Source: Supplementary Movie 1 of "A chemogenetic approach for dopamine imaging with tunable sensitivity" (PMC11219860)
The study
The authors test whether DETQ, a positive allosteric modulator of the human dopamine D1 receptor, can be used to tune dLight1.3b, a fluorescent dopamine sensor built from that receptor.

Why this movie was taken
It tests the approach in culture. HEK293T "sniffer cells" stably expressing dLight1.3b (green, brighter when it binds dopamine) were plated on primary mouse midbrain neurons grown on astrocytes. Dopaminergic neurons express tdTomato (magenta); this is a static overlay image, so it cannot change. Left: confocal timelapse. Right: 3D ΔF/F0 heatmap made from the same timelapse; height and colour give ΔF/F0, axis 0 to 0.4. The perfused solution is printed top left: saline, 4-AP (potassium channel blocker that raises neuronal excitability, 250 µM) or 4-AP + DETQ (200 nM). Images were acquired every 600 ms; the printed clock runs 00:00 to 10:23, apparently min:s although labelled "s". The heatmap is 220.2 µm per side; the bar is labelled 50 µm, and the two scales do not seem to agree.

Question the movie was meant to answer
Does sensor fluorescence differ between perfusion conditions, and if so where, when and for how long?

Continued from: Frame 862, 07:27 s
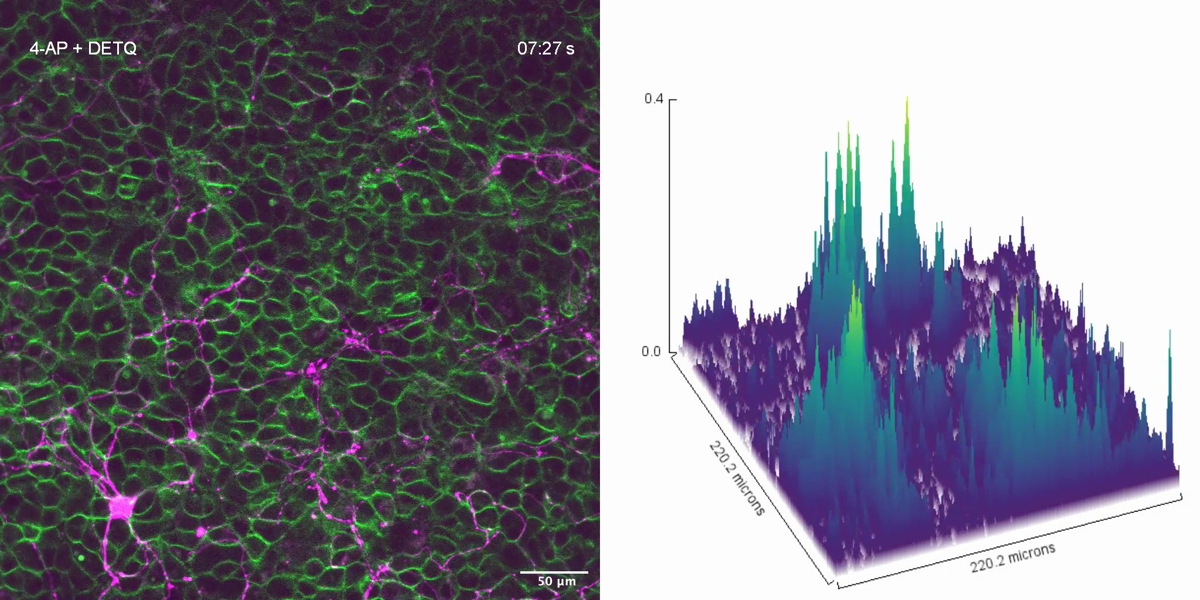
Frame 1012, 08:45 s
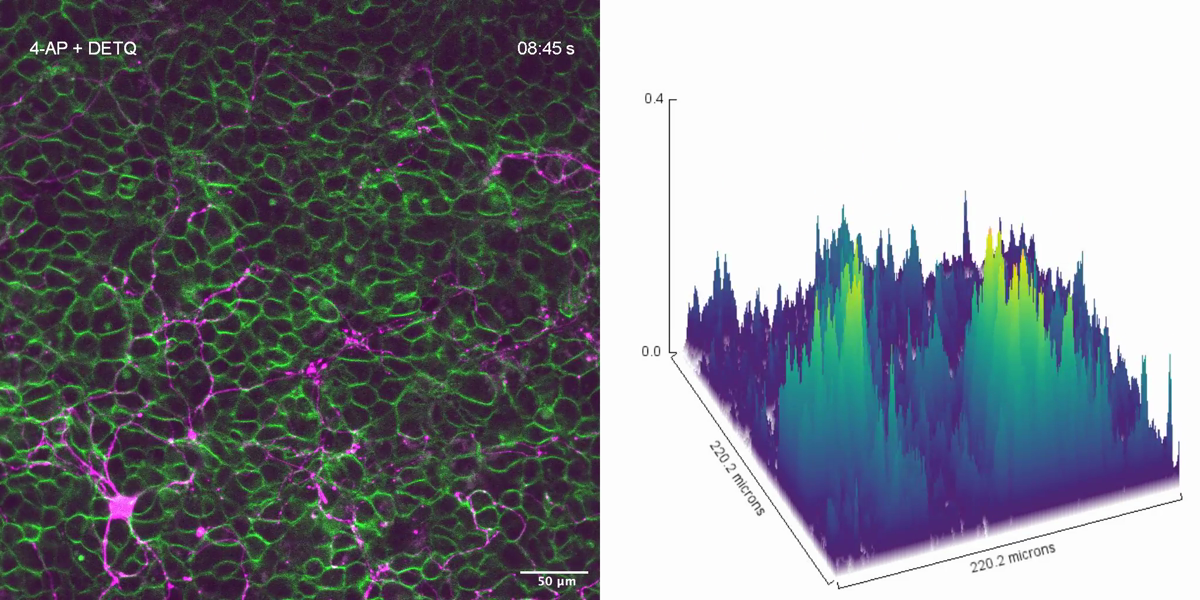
Dopamine around the older sites is now sustained, while the upper arbor still releases it in volleys. Near the large neuron, dLight1.3b reaches its highest level at about 08:20 to 08:30. The central and lower-right areas climb until about 08:33 to 08:40, near the top of the heatmap scale, with little loss by 08:45. Central pulses still arrive at about the rate and step size seen under 4-AP, but their floor has risen about sixfold, so summation of lingering signals, not bigger pulses, makes most of this hill.

The upper groups fire together at about 08:04 and 08:32, both times abruptly, and decay to low levels over 10 to 20 s, which supports a shared axon or common drive. The upper-right process fires at about 08:00, 08:18, 08:26 and 08:43. Cleanly isolated pulses there now fade with a time constant of about 4 to 5 s, against about 2 s at the same place under 4-AP alone, so dopamine stays on the sensor, or outside the cells, longer than before.

Even so, signals under the same DETQ still fall between volleys, so slow unbinding alone cannot hold the older hills for minutes; frequent release must keep refilling them. The ground between sites is also higher by 08:45, consistent with sensitized cells detecting diluted dopamine. Even distant cells have risen slightly, which drift or weak DETQ activation of the sensor could explain.

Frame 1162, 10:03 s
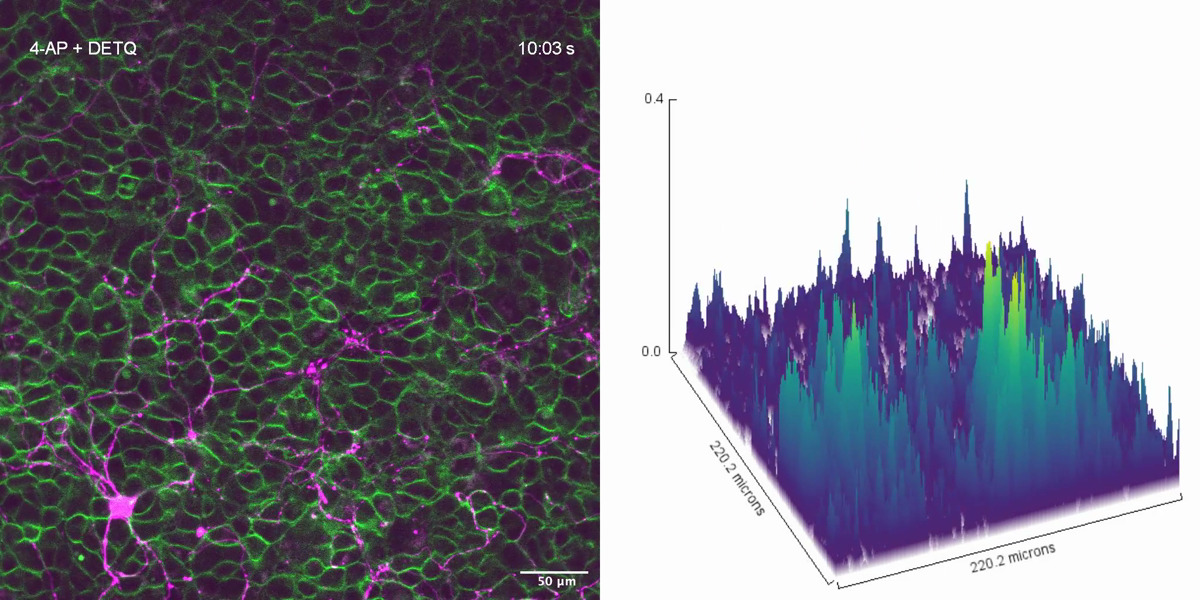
Dopamine release eases while both drugs are still present, yet the older sites never clear. dLight1.3b near the large neuron sinks steadily from its 08:45 level by about a third by 10:03. The lower-right region falls until about 09:10 to 09:25, partly recovers around 09:28 to 09:50, then falls again. The central process shows why: its pulses become sparser, and when none arrive after 09:42 the signal drains to less than half by 10:00. At 10:03 it jumps back abruptly, with steps at least as large as earlier ones.

Full-sized pulses after a gap show that these sniffer cells can still respond and that the axon still has dopamine to release, so at this site fewer pulses explain the decline better than vesicle depletion, bleaching or loss of sensor. Inhibition through the neurons' own D2 autoreceptors or slower firing could space the pulses out; the movie does not separate them.

The upper arbor has fired no volley since 08:32, and its signal fades to near baseline. Two other sources are brief: a small group of cells below the large cell body flares at about 09:21, and the whole upper-right process fires at about 09:41, its signal fading with a time constant of about 5 s.

The ground between sites also falls. DETQ therefore does not lock the sensor in its bright state: the signal still follows changing release, only more slowly.

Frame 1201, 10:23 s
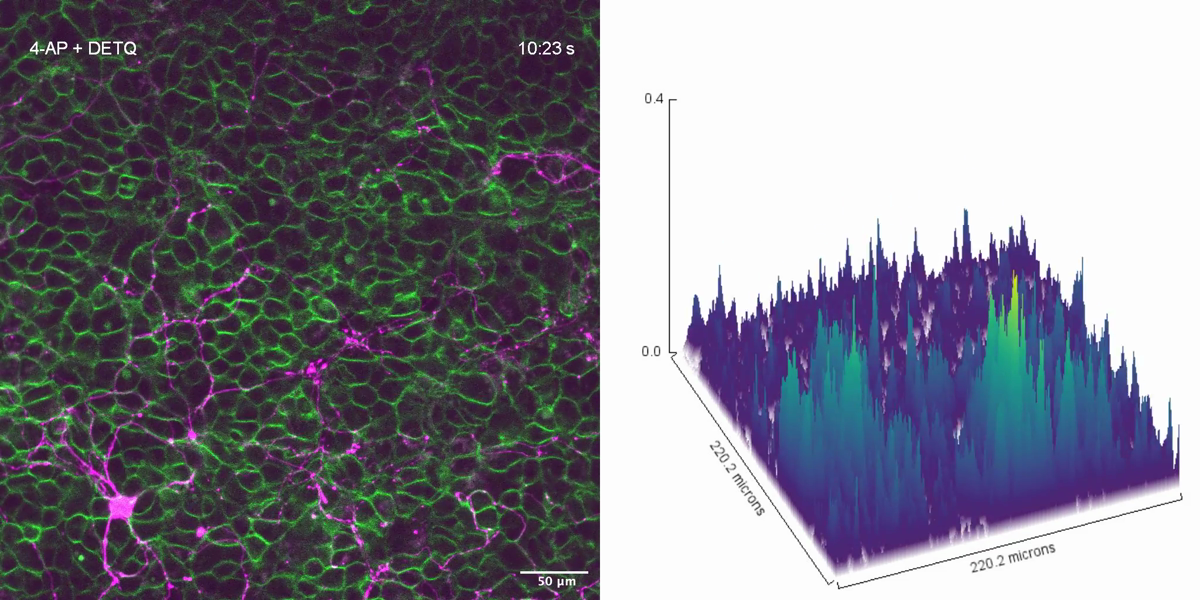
Dopamine release continues in pulses at the central process while the other sites keep fading. After its return at 10:03, the central process fires several pulses in about 12 s, lifting dLight1.3b to its peak on the beads at about 10:06 and keeping it high until about 10:14. No further pulse follows, and the signal drains by over 40 percent by 10:23. The near-neuron hill continues its slow decline and the lower-right region changes little, both still well above baseline. The upper arbor stays near baseline, so its input has paused.

The closing seconds show the relation that governs this culture: level follows pulse rate, with a decay of many seconds between pulses.

Across the movie, saline gave brief, weak local signals, 4-AP gave repeated release at a few sites, and adding DETQ gave higher, wider and longer-lasting signals, strongest around 08:33. At the central process, pulse size and rate hardly changed between 4-AP and DETQ while decay slowed, which fits a sensitized sensor that holds dopamine longer. The upper arbor points the other way, to newly recruited release. Because DETQ always came after 4-AP, this culture alone cannot fully separate the two, nor slower unbinding from slower clearance.

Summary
Midbrain dopaminergic axons release dopamine among HEK293T sniffer cells, whose dLight1.3b brightens on binding it. Diffusion, perfusion and probably reuptake then clear it.

In saline the culture was mostly quiet. A weak patch (about 0.1 ΔF/F0 locally) around the large tdTomato-positive neuron, from about 00:04 and gone by 00:40, suggests spontaneous release. One spot beside a bead flashed at 01:01, and the near-neuron area rose again at about 02:45, before the label changed.

Under 4-AP, labelled from about 02:57, dopamine persisted near that neuron, while a central beaded process fired a pulse every few seconds, independently of it. The upper-right process fired occasionally (04:09, 05:00). Blocked potassium channels probably prolonged spikes and admitted more calcium into varicosities.

With DETQ, labelled from about 05:33, signals grew higher and wider from about 05:55 to 06:15. An upper arbor, silent until then, fired four volleys between 06:59 and 08:32. Central and lower-right cells peaked near the top of the scale at about 08:33. Signals then eased, but the older sites stayed raised at 10:23. The sensor image itself confirms these positions.

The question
Yes, fluorescence differs between conditions. Saline (00:00, 01:47) shows a nearly flat field apart from weak local events lasting seconds to half a minute. 4-AP (04:29) shows a sustained hill near the neuron and a pulsing central site for over two minutes. 4-AP + DETQ (07:27) shows higher, broader hills and an additional upper arbor; the older sites remain raised for about four minutes (10:23), while the upper one pulses.

The movie answers where, when and for how long, but only partly why. At the central process, pulse size and rate stayed much the same while the signal between pulses rose about sixfold, which favours a sensor that holds dopamine longer over growing release there. The upper arbor probably represents newly recruited release. DETQ followed 4-AP in one culture, without a 4-AP-only time control or DETQ alone, so the two cannot be fully separated.

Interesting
1. Pulses fade more slowly with DETQ at the same place. Along the upper-right process, the time constant was about 2 s under 4-AP (04:09, 05:00) and still that short 20 s after the DETQ label (05:53), but about 4 to 5 s later (08:00, 08:43, 09:41). dLight1.3b alone unbinds in about half a second (PMC9187629), and DETQ raises dopamine's affinity for human D1 several-fold (PMC5193077), so slower unbinding could explain this; slower clearance could too. Fairly sure of the slowing, from few pulses. Test: brief dopamine puffs onto sniffer cells without neurons, with and without DETQ.

2. The upper arbor fired as a unit at 06:59, 07:27, 08:04 and 08:32, each time starting at all its groups within 2 s. It showed nothing under 4-AP, although a sensor several-fold less sensitive should have caught such volleys. Probably one branching axon recruited late. Moderately sure. Test: axonal calcium imaging through a long 4-AP exposure without DETQ.

3. After 08:45 the central signal fell as pulses became sparse, then jumped back at 10:03 with full-sized steps. Slower firing or D2 autoreceptor inhibition fits better than vesicle depletion. Fairly sure of the pattern, unsure of its cause. Test: a D2 antagonist with calcium imaging, and a final saturating dopamine dose to check the sensor.

